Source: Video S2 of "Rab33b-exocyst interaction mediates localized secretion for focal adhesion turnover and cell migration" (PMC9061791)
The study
The authors study Rab proteins, regulators of intracellular trafficking, in the migration of cultured human U2OS osteosarcoma cells. Rab33b was previously known mainly as a Golgi protein.

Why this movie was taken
To watch Rab33b and focal adhesions together in living cells. The cells were co-transfected with GFP-Rab33b (green, marks Rab33b and the vesicles carrying it) and RFP-tagged vinculin (red, marks focal adhesions). No knockdown is mentioned for these cells. It is a single panel, a magnified crop of a boxed area of one cell (box 2). One frame every 5 s, printed clock 0 to 95 s. Confocal imaging; the paper names the microscope inconsistently (Zeiss LSM880 or spinning disk). No scale bar is visible in the frames supplied. The white arrow and arrowhead were added by the authors; their meaning is not explained for this movie.

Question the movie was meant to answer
What is the spatial relationship, over time, between Rab33b-positive vesicles and focal adhesions?

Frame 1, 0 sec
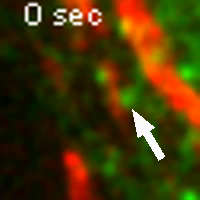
This is a patch of a U2OS cell where it grips its substrate through focal adhesions, clusters of integrins coupled to actin bundles. Vinculin joins talin and actin as tension builds, so RFP-vinculin reports assembled, probably load-bearing adhesions. To migrate, a cell must keep building and dismantling these sites, and in other work vesicle traffic helps by delivering and retrieving integrins, membrane and matrix proteases. Rab GTPases direct such traffic: in the GTP-bound state they sit on membranes and recruit motors, tethers and fusion factors. Rab33b is known mainly from the Golgi, so the movie asks whether its carriers meet adhesions, and whether they stay, pass by or disappear there.

At the start, the adhesions are at different stages or strengths: one is long, thick and vinculin-rich, while a thinner neighbour holds much less vinculin and could be young or disassembling. Rab33b is already on discrete puncta, probably vesicles, among these adhesions. Two flank the thin adhesion, including the arrowed one, and another overlaps the edge of the thick one. The weaker, diffuse GFP signal may be cytosolic Rab33b or out-of-focus membrane. A single frame shows proximity; it cannot separate docking from chance passage, and overlap at this resolution does not prove contact.

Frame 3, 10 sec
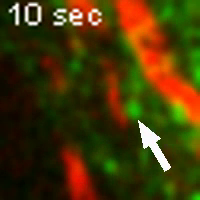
The arrowed Rab33b carrier stays beside the thin adhesion while sliding along its flank toward one end. Nearly all of that travel falls in the first 5 s. At 5 and 10 s a thin Rab33b strand runs back from the carrier to the thick adhesion and on over it, farther than the thin adhesion is long. A carrier at the tip of a membrane tubule would fit, as would carriers in file on one microtubule. A run along such a line, followed by a pause by 10 s, suggests motor transport and then a stall or tether, though diffusion could produce so short a step.

Other carriers behave differently. The one on the thin adhesion's opposite flank fades from that site and may have moved off, and the one on the thick adhesion's edge disappears, while another punctum brightens farther along that edge. A carrier near the lower adhesion hardly moves. Proximity can therefore be brief or sustained. Vinculin persists in the thin adhesion and reaches slightly farther at the arrowed end, too little yet to call growth.

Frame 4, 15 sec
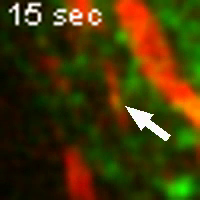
The arrowed Rab33b carrier appears to go from lying beside the thin adhesion to meeting it. Its compact punctum is gone from the flank, and a weaker Rab33b signal now overlaps vinculin partway along the adhesion, where the authors' arrow points. The carrier may have moved onto the adhesion and docked, perhaps then fusing or shedding Rab33b. It could equally have left the focal plane or drifted back into the elongated Rab33b signal nearer the thick adhesion. The 5 s gap hides the path, so fusion and cargo delivery are not shown.

Vinculin thins at the adhesion's arrowed end, undercutting the earlier hint of growth there. One frame cannot separate disassembly from fluctuation or a focus change.

Along the thick adhesion, the bright edge punctum is lost while Rab33b overlap rises just beyond it and another punctum appears farther up the same edge. The carrier near the lower adhesion stays close but dims, so contacts still vary in duration.

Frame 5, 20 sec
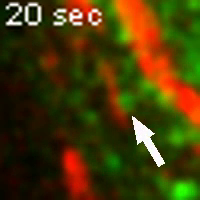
The thin adhesion again has a compact Rab33b carrier against its flank, so the overlap seen at 15 s was at most a brief contact and did not end in a visible lasting merger. That overlap is gone, and the punctum sits just to the side, where the arrow points. If this is the same carrier, it touched the adhesion and slipped back, as expected for a loose tether or a short local excursion. The elongated Rab33b signal toward the thick adhesion has faded too, so a second carrier could have moved in from there. Either way, a Rab33b carrier is again at this adhesion.

Vinculin is again continuous toward the arrowed end, so the thinning at 15 s was probably fluctuation or focus, not disassembly.

Along the thick adhesion, the upper edge punctum persists, while the Rab33b overlap lower down now appears as a spot on its edge. The lower adhesion's neighbouring carrier barely moves, favouring confinement there.

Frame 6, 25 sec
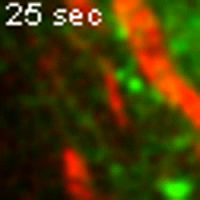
The thin adhesion loses its Rab33b carrier from the flank where the arrow had pointed, yet the adhesion itself persists. Vinculin still runs along most of its length and looks slightly sharper, so the carrier's departure brings no visible disassembly within 5 s. The authors' arrow is gone too, probably because the episode they were marking has ended.

Two Rab33b puncta now sit nearby: a small one touching the thin adhesion farther from the formerly arrowed end, and a much brighter one in the gap toward the thick adhesion. Either could be the departed carrier, moved by a motor or by diffusion, or both could be new arrivals. The brighter one may carry more Rab33b or simply lie better in focus.

On the thick adhesion, the upper edge punctum stays, favouring a longer-lived association there, while the lower edge spot weakens. The lower adhesion's neighbouring carrier shifts only slightly and dims.

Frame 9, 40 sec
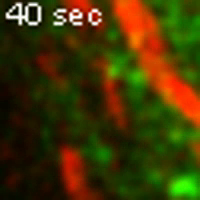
Rab33b carriers keep visiting both adhesions, and most contacts change within one 5 s interval. By 30 s a bright carrier abuts the thick adhesion, with a ring of Rab33b overlapping its vinculin beside it. The ring could outline a larger vesicle or be several small carriers. By 35 s it has given way to a bent Rab33b strand: one arm overlaps the thick adhesion, and the other crosses the gap to a punctum near the thin one. By 40 s the strand is gone and one punctum touches each side. A tubule that split would fit, but so would carriers passing.

The thin adhesion dims slightly yet keeps its length, so these visits bring no clear disassembly.

The carrier beside the lower adhesion makes one larger step along that flank between 30 and 35 s, then moves little by 40 s. The adhesion itself hardly shifts, so this is the carrier's own movement, perhaps a short transport run or diffusion. That weakens my earlier reading of confinement there, just as the loss of the thick adhesion's upper edge punctum by 30 s undercuts a long-lived association.

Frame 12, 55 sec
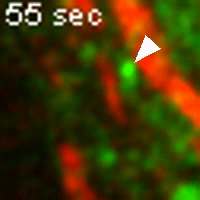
One Rab33b carrier, now marked by the authors' arrowhead, seems to visit both adhesions in turn. At 45 s it is bright against the thick adhesion, at 50 s it reaches across the gap to touch the thin one, and by 55 s it lies between them. If it is the same carrier, it is not committed to one adhesion; motors switching tracks or brief tethering would fit. Its elongated form changes direction each frame, suggesting a flexible tubule or paired vesicles.

The thin adhesion also gains Rab33b overlap near one end at 50 s and loses it by 55 s; a dimmer punctum stays just outside that end from 45 s onward. Vinculin still spans its length, so neither disassembly nor delivery is evident. A fainter overlap on the thick adhesion lasts throughout, where vinculin looks weaker, but it is no brighter than the diffuse Rab33b nearby, and carriers above or below would appear the same.

The carrier beside the lower adhesion brightens by 55 s but hardly advances, so its earlier step did not lead into sustained transport.

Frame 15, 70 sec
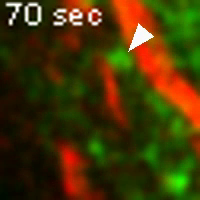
The arrowheaded Rab33b carrier stays in the gap between the thick and thin adhesions for another 15 s, shifting a short way from side to side rather than leaving. It moves toward the thin adhesion by 60 s and back toward the thick one by 65 s, while edging along the gap. By 70 s it is dimmer and spread across the gap, reaching the thin adhesion's end. Loose tethering or restricted diffusion between the actin bundles would fit this better than a sustained motor run. The spreading could be tubulation, a vesicle pair or defocus; it does not show fusion.

Vinculin still runs along the thin adhesion, so prolonged proximity has brought no visible disassembly. On the thick adhesion, the fainter Rab33b overlap persists to 65 s but is weak by 70 s.

The lower adhesion's neighbouring carrier advances again in small, same-direction steps, drawing nearer that adhesion. Its movement is therefore intermittent: nearly still for 15 s, then steady for 15 s.

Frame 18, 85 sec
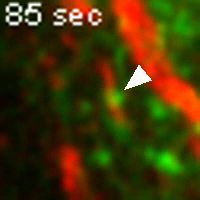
The arrowheaded Rab33b carrier seems to pause at the end of the thin adhesion and then move along onto its middle. From 75 to 80 s it is compact and bright at that end and hardly moves, which fits tethering. A thin Rab33b strand already runs from it along the thick adhesion's edge, so the paused carrier may sit at the tip of a tubule or on a track shared with other membrane. By 85 s it has left, and a dimmer punctum straddles the adhesion's edge about halfway along, its signal overlapping vinculin. If this is the same carrier, it covered about half the adhesion's length in 5 s, which suggests motor transport, so loose tethering describes only part of its behaviour. A faint strand remains near the old position. Alternatively, the first carrier left focus and another appeared.

Vinculin remains on both sides of the contact, so neither disassembly nor cargo delivery is shown. A weak Rab33b signal also appears at the adhesion's opposite end.

The carrier beside the lower adhesion has turned round: from 75 s it retraces its path in small steps, away from its closest approach. That approach was not the start of docking, and the reversal fits opposing motors or confined wandering.

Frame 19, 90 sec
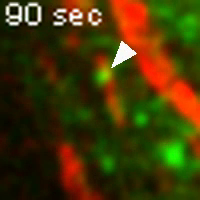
The arrowheaded Rab33b carrier seems to reverse, moving back along the thin adhesion toward the end where it paused earlier, but now on the opposite flank. It is compact and brighter than at 85 s, and its inner edge still overlaps vinculin. If this is one carrier, it stays with the adhesion while changing position, probably through opposing motors, a track change or a short crossing above or below it. That weakens my earlier picture of a single fast motor run. The authors' arrowhead now covers most of the old pause site, so the strand there cannot be followed, and a different carrier could have arrived from it.

Vinculin is continuous where the carrier sat at 85 s, so that contact left no visible gap in the adhesion. A fainter, drawn-out Rab33b signal now overlaps the adhesion's other half, from near the 85 s contact toward the opposite end. It could be membrane left behind, a separate carrier or out-of-focus signal. Cargo delivery remains untested.

Beside the thick adhesion, a Rab33b punctum now sits farther out in the gap, probably departing, with a weaker signal left near the edge. The lower adhesion's neighbouring carrier continues back along its flank the way it came.

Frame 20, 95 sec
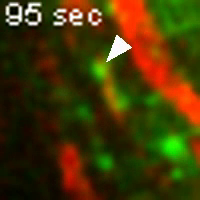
The thin adhesion ends the movie with Rab33b carriers on both flanks, one toward each end, and a continuous Rab33b signal along the adhesion between them. That stretch had little Rab33b 5 s earlier close to the arrowheaded carrier. A membrane tubule linking the two, or membrane spreading along the adhesion, would fit; so would several carriers too close to resolve.

The arrowheaded carrier stays against the adhesion and shifts only slightly toward the end where it paused earlier, favouring a second pause or tether over continued transport. Toward the opposite end, a compact punctum replaces the faint overlap seen at 90 s, while the punctum out in the gap disappears. That carrier may have left the thick adhesion and crossed to the thin one, extending the departure I suggested, but the faint signal could also have brightened in place.

Vinculin dims just beyond the arrowheaded carrier, but that tip has brightened and dimmed by as much before, so this is not evidence of disassembly; the rest of the adhesion persists. The carrier beside the lower adhesion barely moves.

Over 95 s, Rab33b carriers repeatedly meet, linger at and leave adhesions, probably through intermittent transport and tethering, though chance encounters could contribute. Overlap alone does not show fusion, cargo delivery or an effect of Rab33b on adhesion turnover.

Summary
The U2OS cell grips its substrate through vinculin-rich focal adhesions while Rab33b-positive carriers move among them. In other work, Rabs recruit the motors and tethers that control such traffic. At 0 s two carriers flank the thin adhesion. The arrowed one slides along it by 5 s, with a long Rab33b strand running back over the thick adhesion at 5–10 s; a weaker signal overlaps vinculin at 15 s, a carrier is back on the flank at 20 s and it is gone by 25 s. From 30 to 40 s other carriers contact both adhesions. A second marked carrier appears to move between them from 45 to 70 s, pause at the thin adhesion's end at 75–80 s, overlap its middle at 85 s and finish beside it at 95 s, if it is one vesicle throughout. The weakest link is 80–85 s, when the punctum jumps about half the adhesion's length and is dimmer. Motors alternating with tethering are a probable cause, though diffusion could contribute. The carrier near the lower adhesion steps away from its start by 35 s, approaches that adhesion until 70 s and then retraces its path, so its net travel is small. Both main adhesions persist.

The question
The movie partly answers it. Rab33b carriers lie close to adhesions, repeatedly touch them, and usually move on within 5–15 s. Flanking contact is clear at 0, 20 and 95 s, contact from the gap at 40 s, and overlap with vinculin at 15, 85, 90 and 95 s. One carrier appears to remain near the thin adhesion from about 50 s to the end. Stays can be longer: in the sister movie, Rab33b signal reaches an adhesion's tip at 35–40 s and overlap with that adhesion lasts to the end at 70 s.

These contacts are not clearly more frequent than chance here. A Rab33b punctum lies on or right beside the thin adhesion in about half of the frames, and equally often or more at the same outline shifted to nearby adhesion-free places (about 60% on average). The gap toward the thick adhesion is richer in puncta than the thin adhesion. This compares one adhesion in one chosen crop and includes dim puncta, so it does not exclude targeting. The frames do not establish fusion, cargo delivery or an effect on disassembly: vinculin persists, and its dimming at one tip at 95 s is within its usual fluctuation. Confocal overlap cannot prove molecular contact, and 5 s gaps leave identities uncertain.

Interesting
1. The thin adhesion has carriers on nearly the same opposite flanks at 0 and 95 s, and one of these sites is also occupied at 20 s. These may be preferred capture sites: in HeLa cells, talin recruits KANK1 and cortical microtubule-stabilising complexes to adhesion rims (PMC4995097), and post-Golgi carriers run on microtubules to secretion hotspots beside adhesions, with RAB6 and ELKS (PMC6605799). Confidence is low, given the chance comparison above. Test: map many visits to many adhesions against randomised positions, with microtubules and KANK1 or ELKS labelled.

2. A much brighter Rab33b compartment, not followed in my notes, wanders from 15 s in the region beyond the thin adhesion's end, then moves into the space beside the thick adhesion between 80 and 95 s, elongated at 85 s. It touches neither main adhesion and ends nearer the thick one than the thin. It could be a Golgi-derived carrier, a cluster, or autophagy-related, since Rab33B binds ATG16L1 and recruits its complex to phagophores (PMC7395093, PMC8496732). Identity across frames is moderately sure, type unknown. Test: faster imaging with Golgi, ATG16L1 and endosomal markers.

3. Rab33b strands recur: from the arrowed carrier over the thick adhesion at 5–10 s, across the gap at 35 s, from the paused carrier at 75–80 s, and along the thin adhesion between its two carriers at 95 s. Tubules that carry or supply the puncta are possible, as are carriers in file on microtubules or, at 95 s, an adhesion-associated pool. The strands are clearly seen; confidence in tubules is low to moderate. Test: faster TIRF or super-resolution imaging with labelled microtubules and GTP-locked or inactive Rab33b.

